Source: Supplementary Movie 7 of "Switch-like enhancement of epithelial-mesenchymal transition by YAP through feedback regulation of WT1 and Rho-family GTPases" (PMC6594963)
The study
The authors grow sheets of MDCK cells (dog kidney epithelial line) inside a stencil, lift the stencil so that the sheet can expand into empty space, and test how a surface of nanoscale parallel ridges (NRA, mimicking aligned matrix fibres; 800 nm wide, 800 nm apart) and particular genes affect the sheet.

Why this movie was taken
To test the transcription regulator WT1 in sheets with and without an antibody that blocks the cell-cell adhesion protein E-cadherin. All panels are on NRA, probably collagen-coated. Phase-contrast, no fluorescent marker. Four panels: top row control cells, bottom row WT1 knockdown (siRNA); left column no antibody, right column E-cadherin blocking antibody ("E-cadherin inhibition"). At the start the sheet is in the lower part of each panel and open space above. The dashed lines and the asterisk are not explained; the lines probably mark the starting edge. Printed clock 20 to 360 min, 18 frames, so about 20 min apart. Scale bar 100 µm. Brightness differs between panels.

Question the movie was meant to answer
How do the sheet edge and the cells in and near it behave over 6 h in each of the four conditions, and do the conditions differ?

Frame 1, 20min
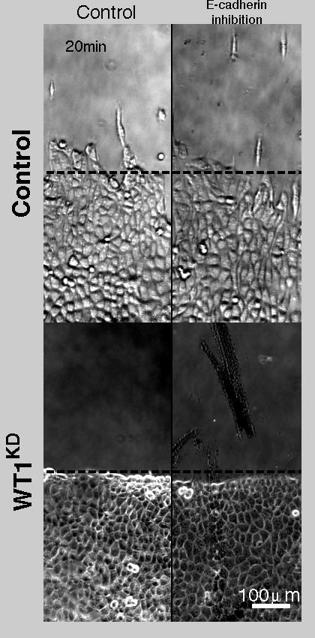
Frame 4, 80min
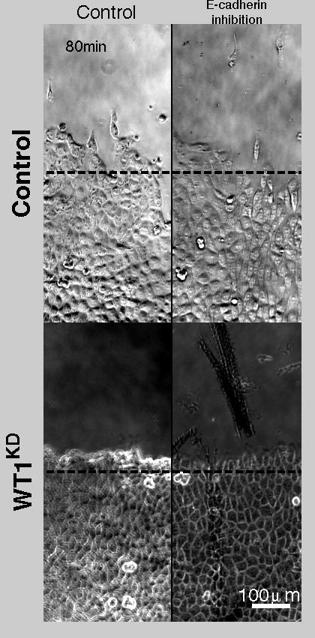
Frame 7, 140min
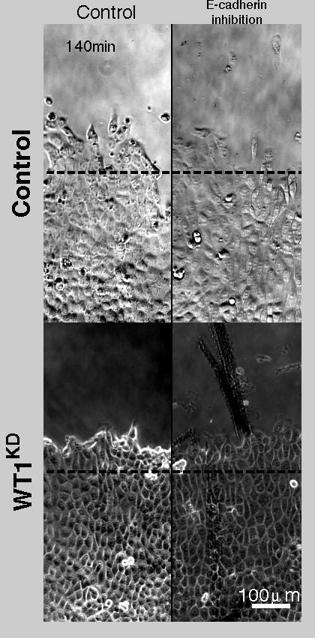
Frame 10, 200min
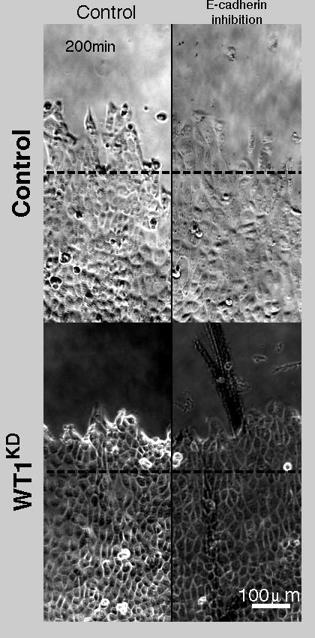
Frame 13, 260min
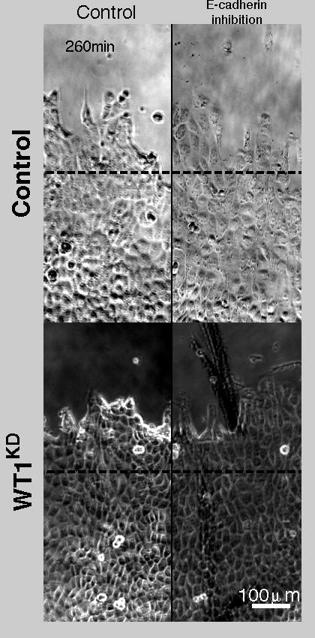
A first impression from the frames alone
The sheet stretches first, then the strain stops growing and it moves almost as a block. Seen: tracked roughly by eye on the close-ups, the two riders separate along the direction of advance by about a quarter between 20 and about 180 min. Their spacing then stays nearly constant, within a few percent, to 360 min, although both keep moving forward. Over 260 to 320 min the deeper rider is even slightly faster. Known: expanding epithelia can stretch near the front before deeper rows mobilise. Inference: the tissue may yield to a strain limit set by junctions, intermediate filaments or contractile reinforcement, after which load passes rearward and followers move with it. Alternatively, deep cells may start crawling on their own at about that time. The earlier notes describe rearward spread but not this plateau.

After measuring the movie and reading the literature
Sheet stretching slows as deeper cells start moving
In this expanding kidney-cell sheet the first rows stretch fast for about three hours and then several times more slowly while deeper rows take their turn, a pattern also seen in most of the paper's other sheets that could be measured and close to travelling stretch waves already described in epithelia.

What went against the finding first. The plateau holds for one of three rider pairs, the riders slide over the sheet, the tracked front band keeps stretching slowly to the end, and the control panel of this same movie shows no significant slow-down.

The first reader's numbers for two rounded doublets are nevertheless right: their spacing grows from 76.5 to 91.6 px by 180 min and then stays at 88.5-92.4 px. A third rider deeper in the sheet keeps separating from the middle one, 33.7 to 74.3 px. The middle doublet overruns its neighbours by about 16 px and the deepest lags by about 9 px, so these objects do not report tissue strain faithfully.

I therefore masked the riders and followed the cells, checking each match forwards and backwards; an imposed 2% stretch came back as 1.99%. In bands moving with the tissue, the front stretches at 5.52±0.20% per 20 min until 180 min and at 1.2% afterwards. The deeper band stretches later, its centre of time lagging by 42 min (29-69). Late forward speeds differ by only about a quarter over 107 px of starting depth, where early speed fell from 4.1 px per step to zero. So a marked slow-down and near-block motion are real; a full stop is not. Two other flow methods straddle this result: PIV tracers continue to stretch, TV-L1 does not.

Seven panels could be measured, about six independent fields after removing a duplicate. The front slow-down is significant in 5 of 6, the deep lag in 5 of 6, both in 4 of 6. It is not particular to WT1 knockdown. The simplest reading is that movement is recruited row by row from the edge, so the front stops being pulled apart from a resting rear. That is inference: no force or signal was recorded, and pulled and self-timed followers cannot be separated. A built-in strain limit needs a common end strain, and the fields end anywhere from 1.18x to 1.80x.

The source paper reports time-averaged speed by depth and dissemination in the parts read, not strain over time. Rearward-moving pulses of strain rate and velocity are published, nearest in PMC4109844, then PMC5990758 and PMC7235313. What remains is a new instance on nanoridges of a known behaviour.

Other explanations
1. Intrinsic strain limit (junctions, keratin, contractility), the reader's inference: about 10%. Needs a common strain at which stretching stops; it came out against. Front-band final stretch is 1.53 (WT1-KD), 1.68 (WT1-KD+antibody), 1.80 and 1.35 (two controls), 1.21 (Movie 7 control), 1.18-1.30 (YAP-KD), and front stretch continues at 1.2-1.7% per step in several fields. Cell-type- or place-specific limits are not excluded. Keratin or catenin depletion cannot be run here.
2. Sliding rounded cells: certain as a contribution to the flat A-B trace, about 10% as the main cause. Against: the slow-down persists with riders masked.
3. Independent timed onset of crawling in deep cells, with no coupling: about 10%. A rise at the two deepest rows at about 180 min (y=602: -1 to 12 µm/h) fits; graded onset with depth favours a spreading front, but does not exclude it.
4. Drift, refocus, splicing: under 2%. Uniform drift cancels in strain; defocus is over before the slow-down.

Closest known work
Nearest: PMC4109844 (Zaritsky 2014; opened in passages): backward-propagating pulses of acceleration and strain rate behind a wound edge in DA3 cells given HGF/SF; it states that all phenomena were also evident in MDCK, to a lesser extent. Same: at one depth stretching rises and falls while its peak moves rearward. Differs: scratch wound, added growth factor, no ridges, no WT1-KD.
PMC5990758 (opened in passages): MDCK strips, large-scale velocity gradient, backward velocity and velocity-gradient waves, model of a front cell pulling a follower that polarises after a delay. Differs: imaged after hours of migration, repeated waves. It cites Serra-Picamal 2012, which I did not open.
PMC7235313 (opened in passages): model, and summary of delayed onset of motion in the bulk.
PMC5379206: seen in search only.
Left as new: only the instance, a first-6-h measurement on nanoridges without added HGF, including one WT1-KD field.

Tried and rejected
Riders as strain markers: rejected, B and C slip in opposite directions against the sheet. A complete stop of strain: rejected in the tracked front band (1.23±0.29% per step late). A conserved plateau strain: rejected. WT1-KD specificity: rejected, two controls and YAP-KD show the front decline. '7 of 7 panels' from a check: withdrawn; its band edges stalled on static background, and a check with a texture mask and bootstrap gives 5 of 6 fields. Antibody delays the deep rows: not supported, because the Movie 7 control lags equally. Duplicate fields: Movie 1 NRA, Movie 5/6 YAP-KD. PIV and TV-L1 disagree after 180 min; PIV in the control+antibody and YAP-KD+antibody panels was unusable.

